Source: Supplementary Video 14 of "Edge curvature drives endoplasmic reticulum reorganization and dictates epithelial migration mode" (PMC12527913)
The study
The authors grow epithelial cell sheets around gaps of defined shape, and also wound mouse embryonic skin. They image the cytoskeleton and organelles, including the endoplasmic reticulum (ER), in cells at the gap edge, and perturb the forces that cells generate.

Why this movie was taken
It is an optogenetic test in cultured MDCK (dog kidney epithelial) cells. Cells were co-transfected with mCherry-tagged photoactivatable Rac1 (PA-Rac1, magenta), a light-switchable form of a small GTPase that regulates actin assembly, and GFP-Sec61β (yellow), a general ER marker. A region about 5 µm across was repeatedly irradiated with a 445 nm laser, alternating with confocal imaging. According to the caption, the first frame is before photoactivation and a yellow outline marks the activated region; the outline is not visible in the first and last frames. Single merged panel, 21 frames; printed clock 0 to 20 min, so about 1 min per frame if evenly spaced. Scale bar 10 µm.

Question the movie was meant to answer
Does the ER change when Rac1 is activated locally, and if so how, where and when, compared with the rest of the cell?

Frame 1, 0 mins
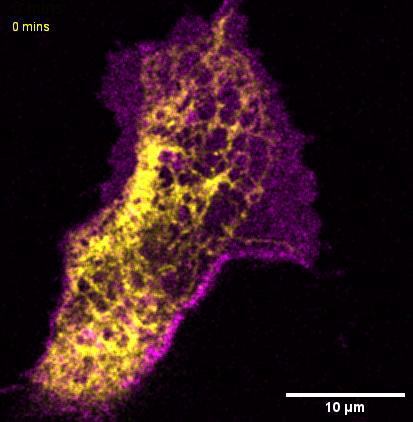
The ER in this MDCK cell is a single continuous membrane network, seen through GFP-Sec61β. In animal cells generally, curvature proteins and atlastin-driven fusion maintain its tubules and junctions, microtubules and motors pull them outward, and flatter sheets or dense matrices fill the interior. PA-Rac1 carries a LOV domain that blocks effector binding in the dark. Blue light lifts the block, and active Rac1 drives branched actin through WAVE and Arp2/3, pushing out a lamellipodium. The domain recloses within about a minute, so irradiation must be repeated. The mCherry tag shows where PA-Rac1 is, not whether it is active, and 488 nm excitation of GFP could itself weakly activate it.

Before activation, the cell is already polarised. ER is dense and finely meshed through the narrower cell body, and opens into polygonal tubules toward the broad end. There, thin, scalloped lamellae contain PA-Rac1 but little ER, apart from a lone tubule following the concave margin. PA-Rac1 is brightest along that smooth concave side, probably because membrane is thicker or folded there. Rounded gaps in the ER are probably other organelles or vacuoles.

The test is whether local protrusion draws ER in, excludes it or reshapes it, against the cell's unlit edges.

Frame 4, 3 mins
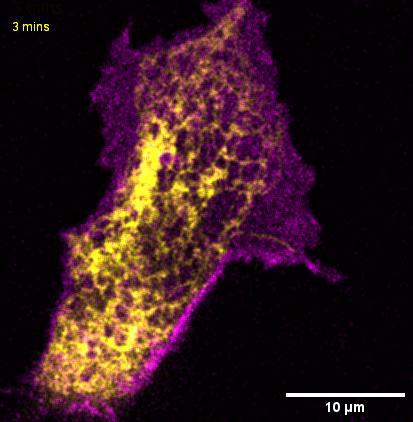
The laser is now activating PA-Rac1 at the bend in the cell's flank, where the outline at 1 min takes in the margin and the ER-rich cytoplasm behind it. Three minutes in, this edge has barely advanced: the corner is slightly sharper, but no broad lamellipodium has formed. In PC-3 cells, local PA-Rac1 activation pushed one out after 1–4 min (PMC4029798), so the lag may reflect weak activation, or adhesion and cortical tension holding this flank back.

The first hint of a local ER change appears by 3 min. The mesh behind the lit edge opens near the margin, so gaps take up about 27% of the area instead of 19%, while their share hardly changes in regions of the same size elsewhere. Dense patches survive further in and little ER has been lost, so one minute's view could still be turnover.

Unlit edges are also active. The lamella adjoining the target spreads by about 1 µm along much of its length and extends a spike from its upper corner, and on the far side the tip of the concave margin draws out into a thin process.

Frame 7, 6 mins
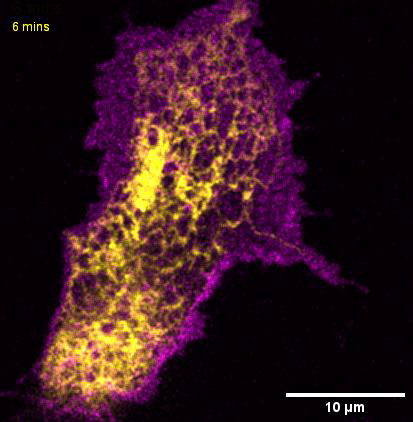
The ER at the target is now thinning out, and this part of the response is local. Between 3 and 6 min the dense ER behind the lit corner opens into distinct tubules and larger gaps, with one tubule running along the flank. The ER signal there falls to about 73% of its starting value, while no unlit region of the same size away from the target loses more than about a tenth. Densely packed ER shrinks from over a third of the target to about a tenth. The mid-cell dense patch meanwhile brightens slightly. Bleaching of GFP by the 445 nm laser may contribute, but the gaps darken more than the tubules, so the membrane has probably spread out or moved inward as well.

The activated flank still has not protruded, so the ER changes without any large advance of the edge. Unlit edges move more. The lamella adjoining the target fills the notch beside its earlier spike and spreads lower down, the far lamella pulls back near the process while spreading higher up, and from about 5 min the once-smooth concave margin bulges into small ruffles. Diffusing active Rac1 or stray activation by 488 nm light could contribute, but these edges were already moving.

The thin process lengthens and its ER tubule straightens along it, stopping short of the tip, perhaps guided by a microtubule.

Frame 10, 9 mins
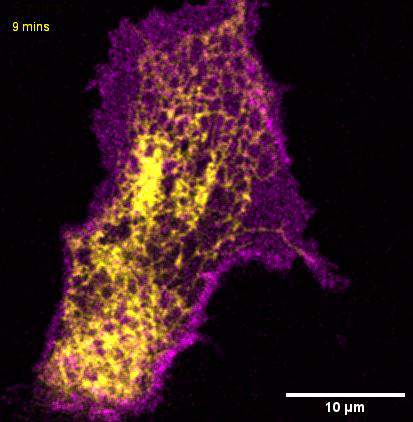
The ER behind the lit edge stays thinned out. Its signal remains near 70% of the starting value, and by 9 min a wide ER-poor gap lies behind the corner beside one remaining dense area. Gaps now fill nearly 30% of the target, a larger rise than in any unlit region of the same size. A single gap may be turnover, but the low ER density has lasted since about 5 min. The corner itself still holds its position, and only the margin just above it fills out slightly, so no lamellipodium explains the loss.

The cell is moving mainly at unlit edges. The far lamella, which bears the process, briefly swells at 7 min, then its upper part withdraws while its lower part edges forward. The peripheral ER does not retreat with it: polygonal tubules stay roughly in place as the margin closes on them, narrowing the ER-free rim. PA-Rac1 brightens along this edge, probably because membrane folds or thickens there. Lamella width here is set more by edge movement than by ER movement.

The thin process reverses, becoming shorter and blunter. Its ER tubule stays inside but bends sharply at the base, as if slackened by retraction or pinned at a microtubule or adhesion. Mid-cell, the compact ER patch loosens at one end.

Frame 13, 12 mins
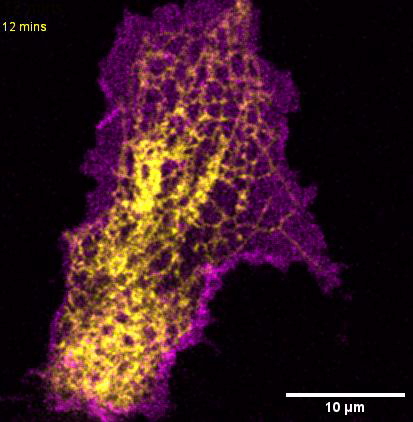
The ER is now growing into the far lamella, well away from the target. A branch appears beside the process tubule by 11 min, and by 12 min long tubules cross the formerly ER-free sector and meet near the base of the process, enclosing large polygons. This is probably microtubule-guided extension followed by fusion, although microtubules are unlabelled. Here ER entry, as well as edge movement, sets the width of the ER-free zone.

The upper margin of this lamella advances again, and its PA-Rac1-bright rim fades as it spreads, consistent with a fold flattening. The process becomes a short tip as lamella fills in beside it.

The lit corner makes its first small protrusion, a spike of just over 1 µm at 10 to 11 min that is gone by 12 min. Bordering the target, the adjoining lamella pushes out a lower lobe by about 1 µm, below a new PA-Rac1-bright ridge that is probably folded membrane. The ER-poor gap behind the corner largely refills with fine mesh, so that gap was transient. The overall loss is not: ER at the target is still about a quarter below its starting value, with few dense patches. Mid-cell, the compact ER patch opens a hole, so ER is remodelling outside the target too.

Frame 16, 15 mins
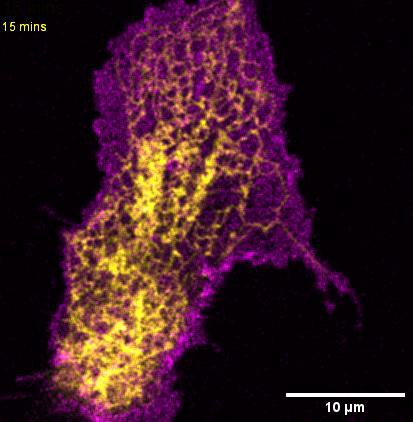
The ER behind the lit corner has settled into a finer mesh that reaches the flank. It stays about 30% below its starting signal, and densely packed ER still fills only about a tenth of the target. The loss is therefore no longer one of wide gaps but of dense membrane. Across the cell body, toward the concave side, ER has become denser, so membrane is probably being redistributed rather than lost.

A faint PA-Rac1-containing thread, about 3 µm long, appears just above the corner at 15 min, probably a filopodium. The corner itself has not moved, and one thread is not a lamellipodium.

Next to the target, the lower lobe of the adjoining lamella withdraws and its bright ridge disappears by 13 min. Higher up, the lamella spreads and polygonal ER moves outward into it.

On the far side, the lamella pulls back around the process, which regrows about 3 µm by 14 min and forks, then curls at its tip. Its ER tubule remains inside, short of the thinnest tips. The new large ER polygon survives as the margin retracts, bending rather than collapsing, probably held by microtubules or adhesions. Mid-cell, the hole in the dense ER patch closes.

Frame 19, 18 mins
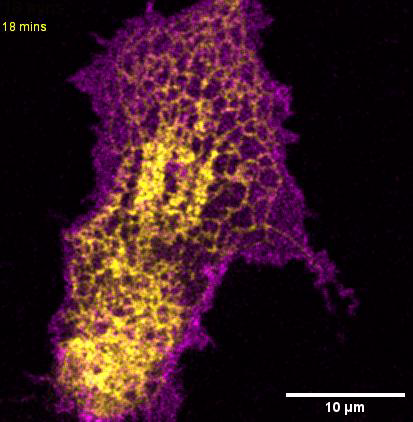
The cell now makes its largest new protrusion of the last three minutes on the upper part of the adjoining lamella, well beyond the target. Between 17 and 18 min, its edge shoots out a pointed lobe of about 2 µm containing PA-Rac1 but no ER, while the nearest polygonal tubules stay behind. Protrusion here outruns ER, probably because actin assembles faster than tubules can extend and fuse.

The activated corner remains in place, with fine ER mesh close behind it. The target still holds about 30% less ER signal than at the start, with almost none of its original dense ER. The thread above the corner is longest at 16 min, then shortens to about 2 µm and dims by 18 min without maturing into a lamellipodium. The lamella beside it fills out slightly, too little to separate from its usual fluctuations.

In the far lamella, ER tubules divide the large polygon into smaller ones by 17 min, probably through branching and fusion. The forked process becomes beaded and shorter by 18 min, and its ER tubule bows again. Mid-cell, the dense patch shows a small hole at 16 min that is closed by 18 min, while ER at the lower end grows denser. Remodelling thus continues across the cell, but the lasting loss of dense ER remains strongest at the target.

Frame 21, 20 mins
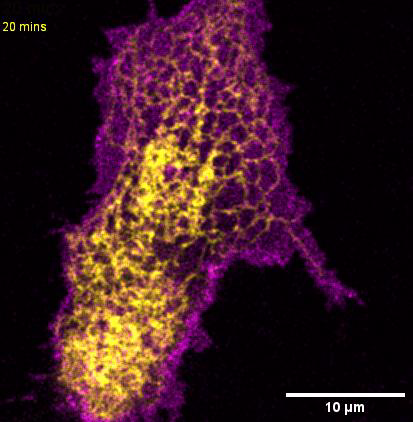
The cell abandons the lobe it had just pushed out: the lobe is gone by 19 min, and a smaller point has formed at that lamella's upper corner by 20 min. The nearest ER network hardly moves, so the ER-free rim narrows as the edge withdraws. By 20 min a thin tubule crosses the rim lower down, a second sign that tubules can extend into lamella.

On the far side, lamella pulls back around the process base while the tip stays nearly in place. Its forks merge into one thicker shaft, and the bowed ER tubule straightens by 19 min, probably re-tensioned or guided by microtubules; by 20 min it kinks slightly where it joins the network. Mid-cell, the dense ER loosens into a mesh, while the lower end stays compact.

The activated corner ends without a lamellipodium, carrying only short, faint spikes. ER tubules beside it now align along the flank. ER at the target recovers slightly, to just under 80% of its starting signal, while the typical unlit region has gained ER. The earlier opening of dense ER is thus largely retained. This is a target-centred ER change, and it came without a large protrusion. One pre-activation frame and no unlit control cell leave spontaneous drift of the dense ER, or some bleaching by the laser, as alternatives.

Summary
The ER in this MDCK cell is a continuous membrane network that remodels as the edges move. Its dense meshwork in the cell body opens into polygonal tubules in the broad end, while thin lamellae contain PA-Rac1 but little ER. After activation began at the bend in the flank, by 1 min, the dense ER behind the lit edge opened into tubules and gaps from about 3 min. Its signal fell to about 73% of the start by 6 min and stayed near 70–80% to the end, while the mesh became finer again from about 12 min. The corner made only a brief spike (10–11 min) and a thread (from 15 min), and the margin just above it filled out slightly. Unlit edges moved more: the concave margin ruffled and advanced from about 5 min, a thin process containing an ER tubule repeatedly grew and shortened, and a lobe formed by 18 min and was gone by 19. Tubules entered the far lamella by 11–12 min and divided its large polygon by 17 min. Mid-cell, the dense patch opened a hole at 12 min and loosened by 20 min.

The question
The ER does change where Rac1 was activated. It shifts from densely packed membrane to a more open, tubular mesh, starting at about 3 min, clear by 5–6 min and lasting to 20 min. Densely packed ER fell from about 39% of the target to about 11% by 6 min. Away from the target, the typical region of the same size kept or gained ER, and none lost as much over any six minutes. The loss extended along the adjacent flank, and later some unlit areas thinned too, while ER became denser on the concave side of the body, which suggests redistribution. It did not need a large protrusion. In the companion microtubule movie, a straight bundle at the lit edge of another PA-Rac1 cell loosens and buckles within a few minutes, so loss of bundled microtubules may let packed ER spread; that link is a guess. One cell with a single pre-activation frame, and no Rac1-activity reporter or unlit control, cannot prove that Rac1 caused the change. Laser bleaching could add to the dimming, but does not by itself explain the deeper gaps.

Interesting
1. An ER tubule follows the thin process, straight at 6 min, bent at its base at 9 min, bowed at 18 min and straight again at 19 min. It may be held along a microtubule or tethered near an adhesion. The bending is clear, its cause uncertain. Imaging microtubules and paxillin, with low-dose nocodazole, would test this.

2. The ER-free rim narrows both when the edge withdraws past stationary tubules (9, 19–20 min) and when tubules grow outward (11–12 min). ER entry may therefore be limited by microtubule access or by retrograde actin flow. I am fairly confident of the two modes, not of the limit. Tracking edge and tubules together while inhibiting Arp2/3 or microtubule growth would separate them.

3. The dense mid-cell ER patch carries a hole at 12–14 min, closes it by 15 min, shows a small one at 16 min and loosens into a mesh by 20 min. It may be a dense tubular matrix or a sheet with dynamic holes, both seen in other cells by super-resolution (PMC6314542), though out-of-focus movement could contribute. Fast super-resolution z-stacks with reticulon and CLIMP63 markers would distinguish these possibilities.

